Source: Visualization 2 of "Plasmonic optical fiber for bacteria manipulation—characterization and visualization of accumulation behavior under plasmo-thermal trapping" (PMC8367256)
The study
The authors print a microstructure array on the end of a thin optical fibre (220 µm diameter), coat it with 50 nm of gold, and send 785 nm laser light (4.7 mW at the tip) down it. The gold array absorbs light and heats locally. They film how bacteria in the surrounding liquid behave.

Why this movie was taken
It is the main recording used to measure bacterial density around the tip over time. E. coli K12 J53-1, unlabelled, are in a dense suspension in phosphate buffered saline, in a thin chamber between coverslips. Imaging is by transmitted white light, with no fluorescence; bacteria block or scatter light, so they look dark. The large dark block entering from the top is the fibre, with its tip pointing down. The file opens with a title card. An on-screen label gives the laser state and playback speed (the last frame reads "Speed x4, Laser OFF"). Recorded at 30 frames per second; no clock is visible in the frames supplied. Scale bar 100 µm.

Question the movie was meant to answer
Does the distribution or movement of the bacteria around the fibre tip depend on whether the laser is on or off, and if so where and how quickly?

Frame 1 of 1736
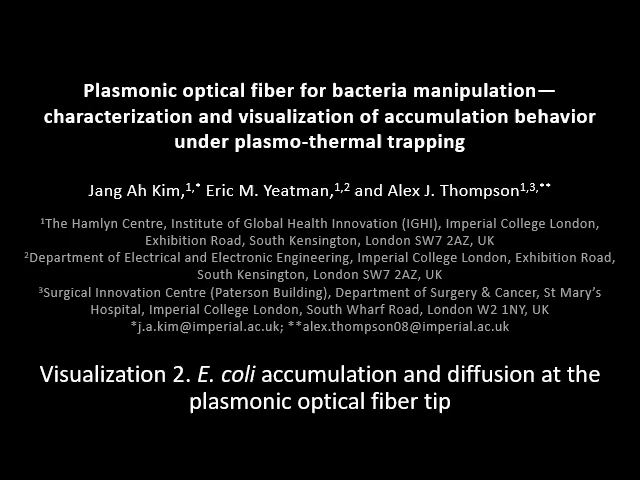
The system is a dense population of *E. coli* K12 J53-1 in phosphate buffered saline, confined between coverslips around a gold-coated fibre tip. Each cell is a rod roughly 2 µm long, so the 220 µm fibre is about a hundred cell lengths wide. In buffer without a carbon source the cells should grow little, so a local rise in density over seconds or minutes would mean transport, not division.

Several processes could move them. *E. coli* with working flagella typically run and tumble at about 20 µm/s and can bias their runs along temperature gradients through the receptors Tar and Tsr; whether these cells swim is not stated. Non-swimming cells diffuse very slowly, well under 1 µm²/s, but can be carried by convection from the heated gold or drift by thermophoresis. Heat might also damage cells or make them stick. Switching the laser on and off tests which responses depend on heating and whether they reverse; speed and flow paths should help separate swimming from passive carriage.

This opening frame is only the title card, so it shows no bacteria and gives no starting distribution. Its words "accumulation", "diffusion" and "plasmo-thermal trapping" are the authors' interpretation, still to be checked against the cells.

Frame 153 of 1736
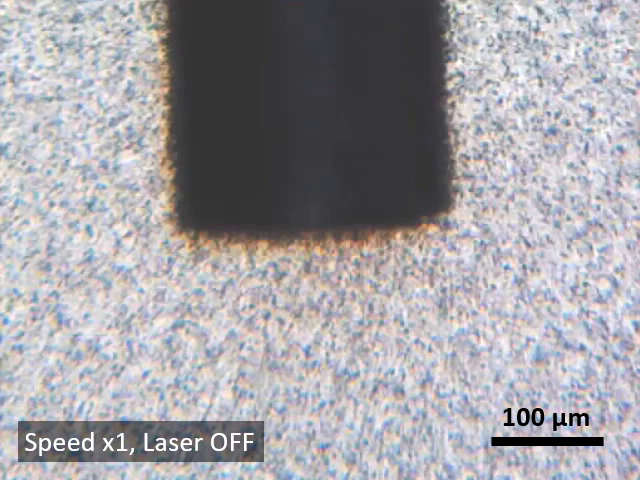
With the laser off, the *E. coli* are spread fairly evenly through the buffer, as expected of a mixed suspension with no strong local attractant or heat source. The fine dark mottling from cells continues at similar density beside the fibre, around its corners and well beyond the tip, with no dense cluster or cell-free zone. Its grains are several micrometres across, larger than one cell, so they probably combine overlapping and out-of-focus bacteria through the chamber depth.

A thin, darker fringe lines the tip face. Because a similar fringe follows one unheated side of the fibre, much of it is probably an edge effect, though a few cells resting on or stuck to the surface could contribute. It is part of the baseline, not accumulation caused by heating.

This single frame of the cells cannot show whether they swim, diffuse or drift. The slight streaking of the mottling beyond the tip hints at motion but does not establish flow.

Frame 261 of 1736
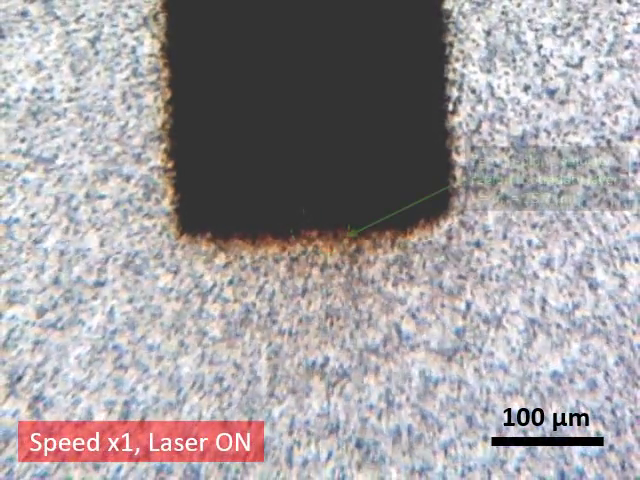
The *E. coli* suspension is being drawn inward toward the tip: as the laser label turns on, at about 7 s into the file, the whole field starts to move together. Before that the dark grains only jittered. Their pattern faded slowly over about 1.5 s, as expected of cells diffusing at roughly 0.4 µm²/s, close to Brownian motion for a body this size, and a cell swimming at 20 µm/s would have gone some 30 µm. Most cells here are therefore not swimming vigorously.

Within about 0.1–0.3 s of the change, grains on every visible side head for the tip, at roughly 15–25 µm/s even 200 µm away. Such a fast, radial and collective start fits heated gold setting the buffer in convection and carrying cells along. Thermotaxis would need a biased random walk of swimming cells, slower to build and less uniform. Heat diffuses about 100 µm through water in roughly 0.1 s, so flow could start this quickly.

Just beyond the middle of the tip, a faint shade appears after about 2 s of heating. It is probably the first extra cells, though stray laser light could also tint this zone. Density elsewhere looks unchanged.

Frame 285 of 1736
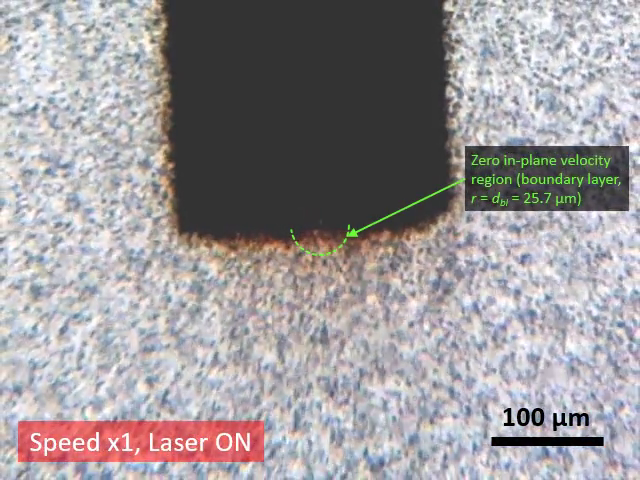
The *E. coli* now seem to be starting to gather in front of the heated tip. Over about 0.8 s, the faint shade beyond the middle of the tip persists and broadens slightly, with dark grains more closely packed over several tens of micrometres; elsewhere the density looks unchanged. Stray laser light could add some tint, but would not by itself pack the grains more closely.

The cells keep streaming toward the tip from all visible sides at about 20–25 µm/s, so convection is delivering them. The new semicircle marks the authors' 25.7 µm zone of zero in-plane velocity, where rising warm buffer would turn flow out of the imaging plane. A companion recording of this set-up supports that: cells move inward in a low focal plane and outward in a higher one, so the stream loops. These frames do not show cells stopping in the zone.

Flow alone should carry out as many cells as it brings in. Lasting accumulation therefore needs cells to leave the stream, perhaps by thermophoresis, attraction in a heat-induced electric field, settling, sticking or swimming. In later work with similar fibres, non-motile *Klebsiella* gathered strongly in saline but not in pure water, while small beads hardly gathered, which favours an ion-dependent force over swimming (PMC10353699). Growth is far too slow.

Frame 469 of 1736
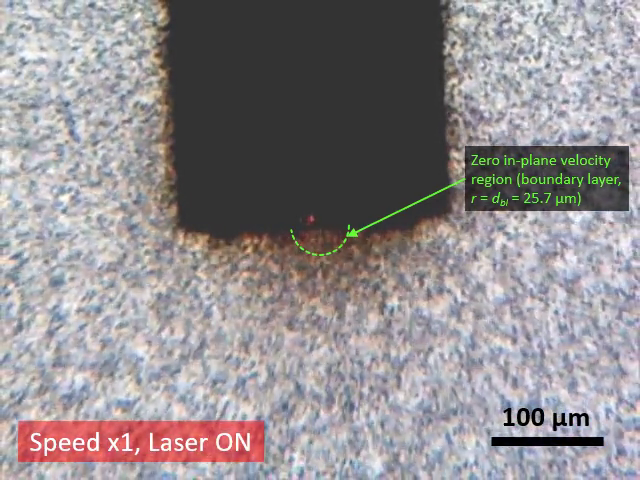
The *E. coli* are now accumulating in front of the heated tip. Over about 6 s, the zone beyond the middle of the tip darkens progressively into a diffuse cap about 100 µm wide that reaches roughly 50 µm into the buffer. The whole view dims by about a tenth as well, but the cap darkens much more than the distant suspension; stray laser light would add brightness, so this strengthens the case for extra cells.

Beyond the tip, many dark grains are drawn into short streaks converging on its centre, and their pattern travels inward at a steady 20–30 µm/s. Convection at that speed could bring cells from more than 100 µm away within this interval. No depleted ring appears, so the stream probably draws cells from a wide area.

The cap extends beyond the marked 25.7 µm zone, perhaps because cells slow and crowd before reaching it. Settling now looks a weak explanation for retention: a bacterium typically sinks only about 0.1 µm/s, under 1 µm in this time. Thermophoresis, sticking or weak recirculation remain possible; switching the laser off should help reveal whether cells are stuck.

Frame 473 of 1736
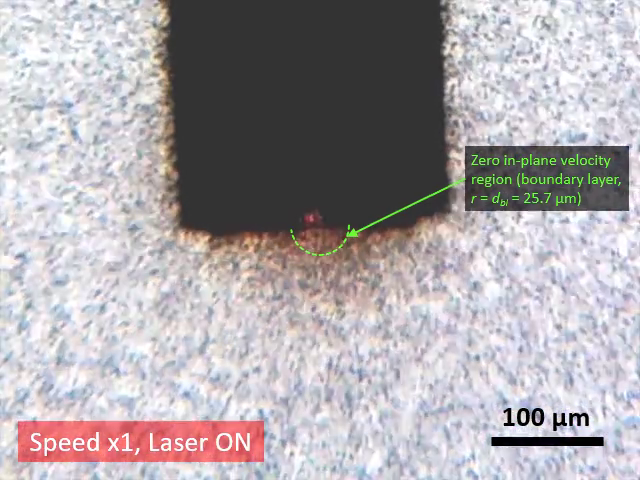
The *E. coli* cap has not visibly dispersed or grown in these 0.13 s. The whole view brightens at once, including buffer far from the tip and even the laser spot, so the paler cap reflects a camera exposure or lighting step rather than cells leaving. Emptying a cap about 50 µm deep this quickly would take speeds near 400 µm/s, far beyond *E. coli* swimming, and nothing in the mottling suggests such a rush. Relative to the surrounding suspension, the buffer in front of the middle of the tip is still darker, and the grains beyond it still form short streaks pointing toward the tip, so cells are probably still being carried inward and held there.

The step limits how density can be read: raw darkness cannot be compared across it, only cap against distant suspension in the same frame. Retention by thermophoresis, sticking or recirculation remains unresolved.

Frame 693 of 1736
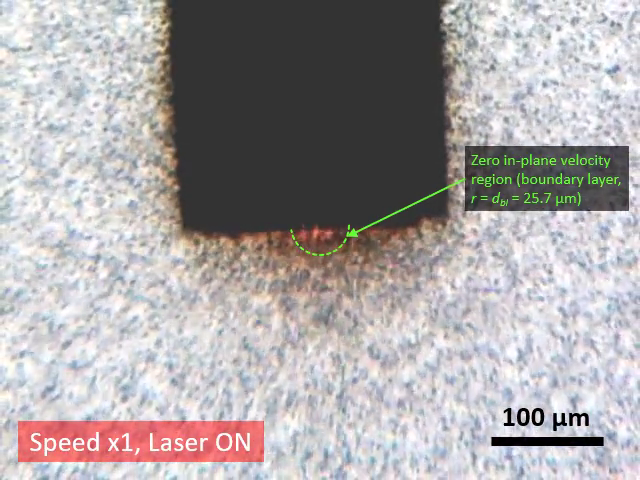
The *E. coli* cap keeps building in front of the heated tip, gradually rather than in a burst. Over about 7 s it darkens relative to the distant suspension in the same frame, spans most of the tip face and reaches roughly 70–80 µm into the buffer, with cells most tightly packed next to the gold. Brownian diffusion would move a non-swimming cell only a few micrometres in this time, so transport by flow still fits best. Streaks continue to converge on the tip from well beyond the cap, and no depleted zone opens around it.

Sticking to the gold cannot explain most of the cap, because it extends tens of micrometres from that surface and its grains keep rearranging. The cells are more likely recirculating or slowed in the buffer, perhaps helped by thermophoresis, though some could adhere to a coverslip. Brighter laser light at the tip face may be scatter from gathered cells, but a small fibre shift could also change it.

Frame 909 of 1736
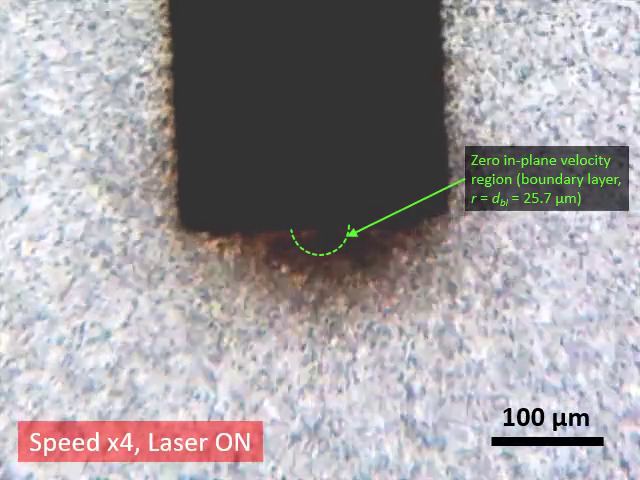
The heated tip is packing *E. coli* into an increasingly dense core more than it is enlarging the cap. The cap still reaches only about 80 µm into the buffer. Next to the gold, though, a nearly opaque patch roughly 100 µm wide and 30 µm deep now fills and overruns the marked zero in-plane velocity zone. Its diffuse, grainy edge fits crowded cells better than a vapour bubble, which should have a sharp rim.

Playback changes to fourfold speed partway, so about 20 s or more passed, and the brief paling at that splice is a cross-fade, not dispersal. Convection probably still feeds the cap, since some radial streaks remain and no depleted ring opens. The core's position fits cells being held where in-plane flow stalls, though thermophoresis or sticking in this innermost layer could help.

The laser spot faded as the core thickened, probably hidden by cells, so its earlier brightness was not a reliable sign of gathering.

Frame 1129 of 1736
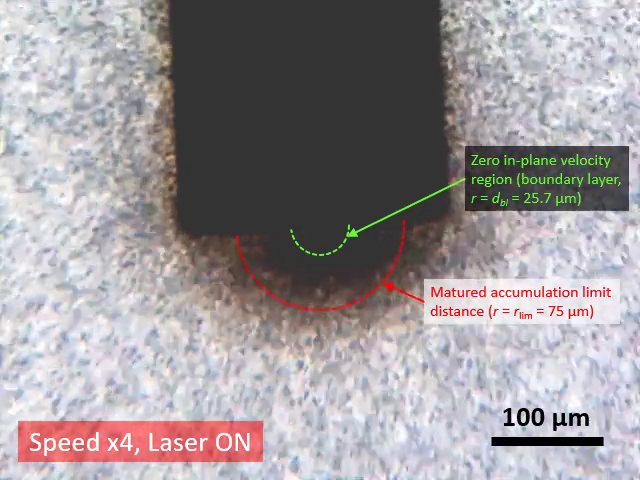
The heated tip keeps collecting *E. coli*, and the dense core now grows outward as well as darkening. Over roughly 29 s of real time (fourfold playback), its nearly opaque part deepens from about 30 to 45–50 µm and widens from roughly 100 to 150 µm or more, so its front advances at around 0.5–0.7 µm/s. That is far slower than the cells streaming in from the sides, which still travel at 20–30 µm/s. Slow, steady growth under a fast stream fits cells arriving continuously and piling up at the edge, with only some retained on each pass. The distant suspension shows no obvious depletion.

The core extends well beyond the marked 25.7 µm zone, so stalled in-plane flow there cannot alone explain retention. Crowding, recirculation through the chamber depth or thermophoresis may hold the outer cells.

The new 75 µm arc is the authors' limit, not a sharp boundary: a thinner haze of cells reaches about 90–100 µm and spreads around the fibre corners, farther than before. The core is still enlarging, so this interval shows no plateau. Because its centre is nearly opaque, further packing there can no longer be measured.

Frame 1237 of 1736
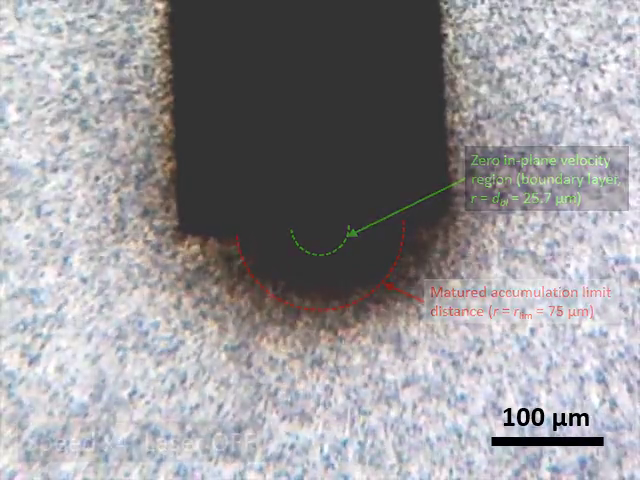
The heated tip goes on packing in *E. coli* until the laser goes off, so the aggregate had not plateaued. The nearly opaque core deepens from about 45–50 to 55–60 µm and widens by some 20 µm, now almost filling the authors' 75 µm arc. At fourfold playback this took about 14 s, giving a front speed near 0.7–0.9 µm/s, similar to before. Part of the last darkening could be a skip at a splice, so I would not read it as acceleration. Haze still reaches about 100 µm and wraps the fibre corners, so supply continued without an obvious depleted zone.

The inflow then stops almost at once. Grains far from the tip were still moving inward at about 25 µm/s until shortly before this frame; within about a second of real time they fall below 1 µm/s and become sharp and unstreaked, just before the "Laser OFF" label fades in. That fits convection dying as the gold cools, and it shows that the stream depended on heating rather than on the cells swimming toward the tip. The cap is still intact. If flow or heat held the cells, it should now loosen; stuck cells should remain.

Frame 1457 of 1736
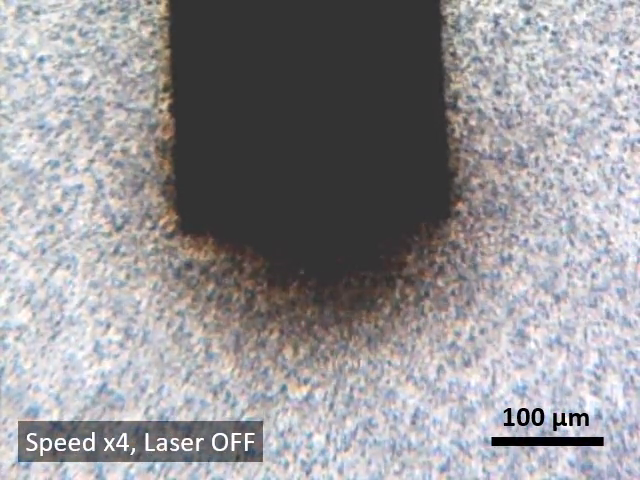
Without heating, the *E. coli* aggregate loosens and its cells spread back into the buffer, so holding most of it together required the laser. Over about 29 s of real time (fourfold playback), the nearly opaque core recedes from roughly 50–60 to about 40 µm deep and narrows. Meanwhile the grainy haze thickens about 90–140 µm beyond the middle of the tip, which points to redistribution rather than simple fading. Individual grains now show along the core's edge, as expected if cells there are no longer tightly packed.

The release is gradual, with no burst at switch-off, although heat should dissipate within about a second. The surrounding grains jitter in place as they did before heating, at a rate close to Brownian diffusion (about 0.4 µm²/s), which argues against most cells swimming. Brownian motion alone would move a cell only about 5 µm in this time. Beyond the core, however, the whole pattern also creeps away from the tip at about 0.2 µm/s, adding several micrometres. Slumping of the dense, slightly heavy cell cloud is a likely cause; other slow residual flow is possible.

The remaining core need not be stuck: it may simply not have thinned enough to transmit light.

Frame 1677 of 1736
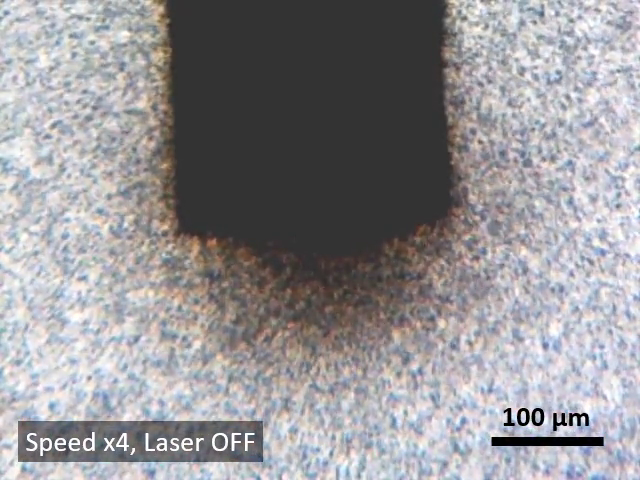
The *E. coli* aggregate keeps dissolving without heat, and most of the cells still packed at the previous view prove to be free to leave. Over another 29 s or so of real time, the nearly opaque core shrinks steadily, losing about half its area, to a shallow patch against the middle of the tip. Separate grains now show where the core had blocked the light, which weakens permanent sticking as the main hold; a thin layer could still adhere to the gold.

The haze thins inside and thickens outside: its visible edge moves only a few micrometres, to about 115–120 µm, but cells become denser 120–160 µm beyond the tip. Grains there creep outward at 0.2–0.3 µm/s, on top of Brownian jitter. At that pace a cell would drift some 10–20 µm in the 58 s since switch-off, compared with about 7 µm by Brownian motion, so slow collective outflow can explain most of the spread without swimming. A dense cloud slumping and spreading along the chamber floor would do this. Release is incomplete: the buffer before the tip remains denser than the distant suspension.

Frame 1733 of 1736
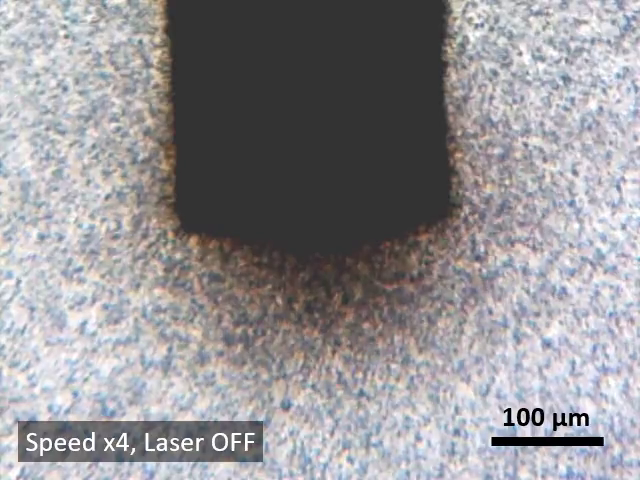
Over another 7–8 s of real time without heat, the *E. coli* core thins only slightly more. A shallow, nearly opaque patch about 20–25 µm deep still covers the middle of the tip, while on either side separate grains reach almost to the gold where packed cells had overrun it. The steady loss since switch-off further weakens permanent sticking as the main hold, although some cells may remain attached to the gold or in the thin dark fringe, which was present before heating.

The surrounding cloud wraps the fibre corners and is still thickening slightly at its outer edge, more than 120 µm beyond the tip. Its cells are therefore creeping outward, at about 0.3 µm/s, rather than being swept away. Many dark grains keep nearly the same place for several seconds, which argues against strong flow or vigorous swimming by most cells.

The movie therefore shows gathering during heating and slower loosening afterward. About 66 s after switch-off, recovery remains incomplete, and whether recirculation, thermophoresis or both held the cells is unresolved.

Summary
The gold-coated fibre tip turns laser light into local heat, and the *E. coli* suspension responds by gathering at the tip. Before heating, cells were spread evenly (frame 153) and only jittered, at a rate close to Brownian motion. At switch-on, about 7 s into the file, the whole field began streaming toward the tip within about 0.3 s, at roughly 20–30 µm/s, probably because warm buffer convects and carries cells. That stream lasted until the laser went off. A faint cap appeared after about 2 s of heating. It became diffuse and clear by about 9 s, and reached 70–80 µm by about 16 s. A nearly opaque core then formed, growing to 55–60 µm deep and about 150 µm wide after very roughly 77 s of heating (frame 1237), without a visible plateau. The fourfold playback and splices make that duration approximate.

At switch-off the inflow stopped within about a second, but the core loosened only gradually: to about 40 µm deep at 29 s and a shallow patch, about 20–30 µm deep, at 58–66 s, inside a haze that kept creeping outward. Division is too slow to explain this, so cells were transported. What held them during heating, recirculation, thermophoresis or both, remains unresolved.

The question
Yes, both distribution and movement depend on the laser; the movie answers this clearly for one on–off cycle. Cells move inward from all visible sides almost at once, gather in front of the middle of the tip within about 2–3 s (frames 261, 285), become obvious within 9–16 s (frames 469, 693) and are densest at the end of heating (frame 1237). Switching off stops the inflow quickly but reverses the gathering slowly and incompletely within 66 s (frames 1457, 1677, 1733). A companion low-magnification recording adds a second cycle: the cloud loosens with the laser off, is drawn in and sharpened when heated again, then loosens once more.

Vertical motion cannot be read here, but another companion recording shows inflow in a low focal plane and outflow in a higher one, as expected of a convection loop. The exposure step at frame 473 and the opaque core limit density measurement. There is no bare-fibre control or temperature map in this movie.

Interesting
1. After switch-off the cloud spreads farther than Brownian motion predicts, although single grains jitter at a near-Brownian 0.4 µm²/s. The difference is a slow outward creep of 0.2–0.3 µm/s, probably the dense cloud slumping. Good confidence in the creep, low in the cause. Vary cell density and buffer density, and image the chamber from the side.

2. Most packed cells release, leaving a shallow opaque patch at the centre of the tip (frame 1733). Some cells may have been damaged or begun adhering where heating was strongest, or the patch may simply be slow to disperse. Fairly confident of release; cause unknown. Film longer, stain for viability with propidium iodide, rinse the tip, and vary heating time.

3. The stream moves at 20–30 µm/s, yet the core's front advances below 1 µm/s and no depleted ring forms, so cells probably pass the tip many times and few are kept on each pass. In later work with similar fibres, non-motile *Klebsiella* gathered even more strongly than *E. coli*, did so in saline but not in pure water, and 1.1 µm beads hardly gathered (PMC10353699). That suggests an ion-dependent attraction holds the cells, not swimming. Moderate confidence. Repeat with this strain in buffers of different salt, with killed cells, and with tracer beads imaged by confocal microscopy.

